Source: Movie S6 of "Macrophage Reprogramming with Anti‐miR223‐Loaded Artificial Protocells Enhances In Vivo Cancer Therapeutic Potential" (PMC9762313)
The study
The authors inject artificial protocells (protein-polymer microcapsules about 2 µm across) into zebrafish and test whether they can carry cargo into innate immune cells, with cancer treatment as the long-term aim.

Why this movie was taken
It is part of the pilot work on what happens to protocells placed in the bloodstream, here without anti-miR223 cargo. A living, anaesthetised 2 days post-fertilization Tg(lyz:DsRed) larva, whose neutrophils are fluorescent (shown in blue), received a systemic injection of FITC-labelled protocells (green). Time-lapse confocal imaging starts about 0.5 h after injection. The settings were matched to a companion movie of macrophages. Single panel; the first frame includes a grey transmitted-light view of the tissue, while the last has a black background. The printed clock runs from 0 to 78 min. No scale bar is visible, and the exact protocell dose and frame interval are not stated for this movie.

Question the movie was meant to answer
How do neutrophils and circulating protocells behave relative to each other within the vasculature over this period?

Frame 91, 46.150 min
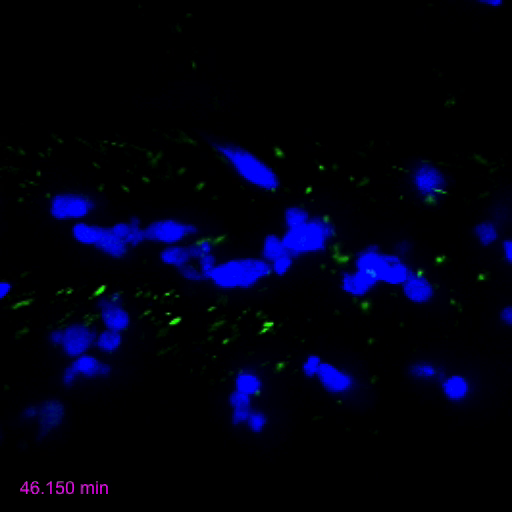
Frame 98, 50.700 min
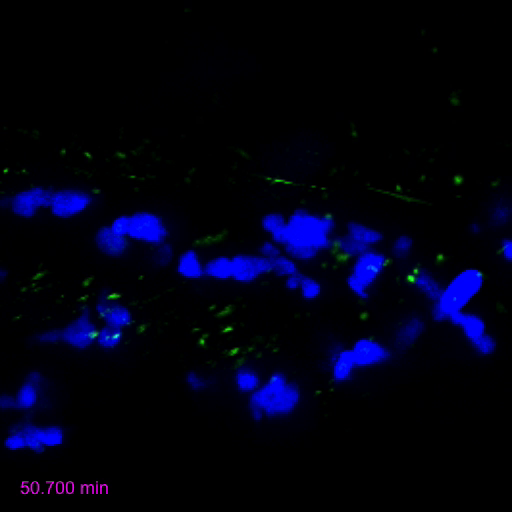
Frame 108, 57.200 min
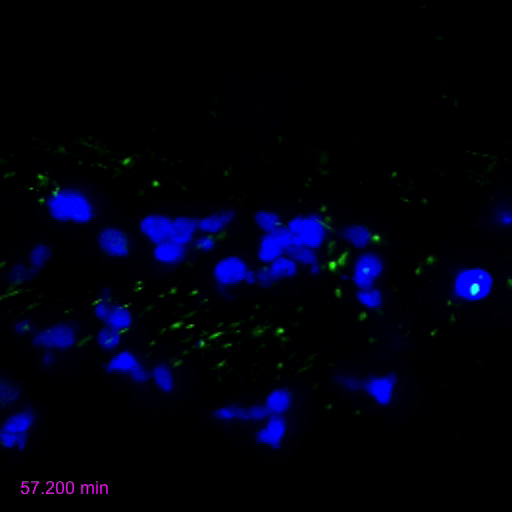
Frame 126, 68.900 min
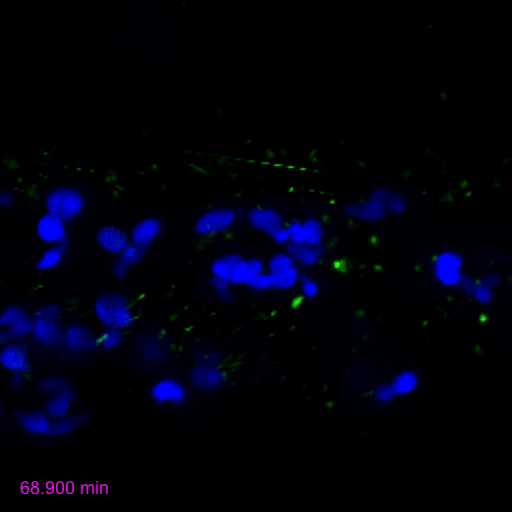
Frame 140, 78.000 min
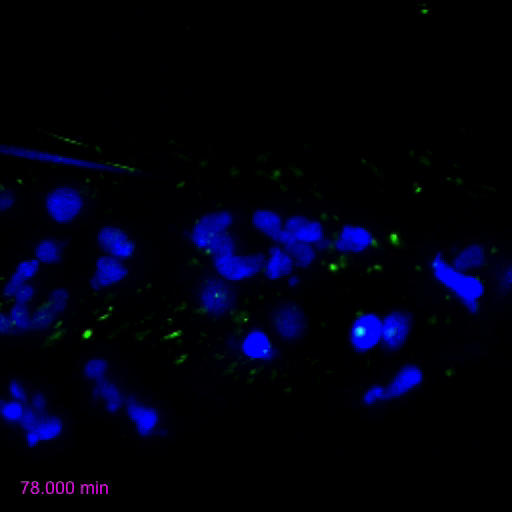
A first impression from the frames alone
Bright and dim neighbouring round cells with matching FITC spots may be one moving, protocell-carrying neutrophil imaged twice. Seen: in the last frame a saturated round neutrophil touches a dimmer round one. Each holds a compact, unstreaked FITC signal at a similar off-centre position, and the dim cell's signal is fainter in step with its DsRed. Another bright/dim round pair lies nearby. Inference: if the image is projected from slices taken one after another, a slowly rolling cell would appear twice. The spot would then have moved with the cell between slices, which is the leave-together evidence missing elsewhere. Two neutrophils that each carry cargo is the alternative. The notes mention only one cell.

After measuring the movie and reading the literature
Two neighbouring neutrophils, or one imaged twice?
In the last frame, two touching round neutrophils in a zebrafish vein, one bright and one dim, each show a green particle in a similar place; this could be one moving cell caught twice during a slow scan or simply two cells, and the movie cannot decide.

The decisive test, asking which optical slices hold each outline, cannot be run on this projected movie. Everything below concerns one pair in one final frame.

Seen: two round neutrophils lie side by side in the vein, neither present 39 s earlier. One is saturated, one dimmer, and each has a single compact green spot left of centre. Saturated DsRed pixels generally show no green, so general bleed-through is unlikely.

Could it be one cell seen twice? The paper displays zebrafish images as maximum projections, so a slowly moving cell could be copied between slices. The pair is unusually alike. At a low threshold the outlines are 42 x 32 and 42 x 30 px with the same tilt, and spot offsets differ by 3.5 px; none of 1514 cross-frame pairs matched on both. Rerun at five thresholds, 0 to 2 pairs matched, although outline likeness alone weakens as the threshold rises. The bright cell's rim predicts the dim one's better than 13 other cells did (0.937 against at most 0.90). These tests were chosen after the pair.

Against it, the spots are 31 px apart but the bodies 25-29 px, so the copy is not rigid. Green falls to about 0.3 and the unsaturated DsRed rim to about 0.56, so 'fainter in step' is not supported; clipping limits this test. The second bright/dim pair fails: one has a spot, the other none. Among 14 same-frame close pairs only this one matches in outline, and among 6 with green in both only this one matches in offset. Touching pairs are thus usually two cells.

Nor does a compact spot prove cargo. In frame 108 a strong compact spot overlies a persistent neutrophil for one frame.

I put double imaging at about 45%, two neutrophils at about 45%, and a passing particle or other cause at about 10%. If it is one cell, a nearly kept offset suggests sliding rather than rolling (inference). The cause remains untested, and three other movies offer no circulating neutrophils for comparison.

The biological gain is small. The source already shows and counts neutrophils containing protocells, about 14% at 0.5 h, with a rendered example, although this movie's legend says neutrophils are unable to capture them. Only the possible co-movement is unreported there, and it is unproven. The nearest other paper opened, PMC8453019, describes slow rolling and crawling without carried particles in the passages read.

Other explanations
1. Two separate neutrophils at different depths, each with or overlapped by a protocell: about 45%. FOR: the displacement and fading mismatches; 13 of 14 same-frame close pairs have unlike outlines, so touching pairs are usually two cells; new round cells cluster anyway (11 pairs at 24-45 px against 5.4 expected, p = 0.01, a check, though true doubling would also raise this); 53% of transient round cells have green above 75 and 19% have it within 8 px of the centre; the paper plots about 14% of neutrophils with protocells at 0.5 hpi. AGAINST: unusual joint likeness and rim fit.
2. A particle above or below a cell in projection for at least one spot, or another cause: about 10%. FOR: a compact spot (peak 255, 105 px) lies over a persistent neutrophil in frame 108 only, with green 1 and 0 there in frames 107 and 109, so a compact in-cell spot does not prove cargo. AGAINST: free spots in this part of the vein average 0.94 per frame, and only 6 reach 200 in 120 frames.
3. Bleed-through or a duplicated frame: unlikely. A specimen jump within the stack is not supported by the static cells but was not tested decisively.

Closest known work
PMC9762313 (opened; source, nearest): neutrophils with internalised protocells are shown and counted; it makes no co-movement or double-image claim. What is left as new is only the possible co-movement of one cell and its particle in one frame, which is unproven. PMC8453019 (opened at the passages on rolling): describes neutrophil capture, rolling, slow rolling and intraluminal crawling and studies zebrafish CD18; a possible source of slow motion, with no carried particles in the passages read. PMC6901937 and PMC4428079 (not opened; abstract openings only): cardiac tissue motion in intravital microscopy, not a vascular cell copied between slices. PMC5470028 (not opened): zebrafish neutrophil migration through blood. Five searches found no paper on this exact case; doubling of moving objects in sequential stacks is established microscopy knowledge.

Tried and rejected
Autocorrelation of transient signal: DsRed result inflated by activity bursts, FITC flat; no preferred ghost spacing, and no verified ghost as positive control, so not counted either way. Raster shear: midline slopes -0.11 and -0.13 px per line; motion of 30 px per slice would give too little shear to see, so this is shared shape, not speed. Whole-cell DsRed ratio: blocked by clipping. Static-cell self-correlation: no clear doubling, no positive control. Companion movies: no comparable moving neutrophils. Slice-level test and physical speed: impossible without raw stacks, pixel size and slice timing.

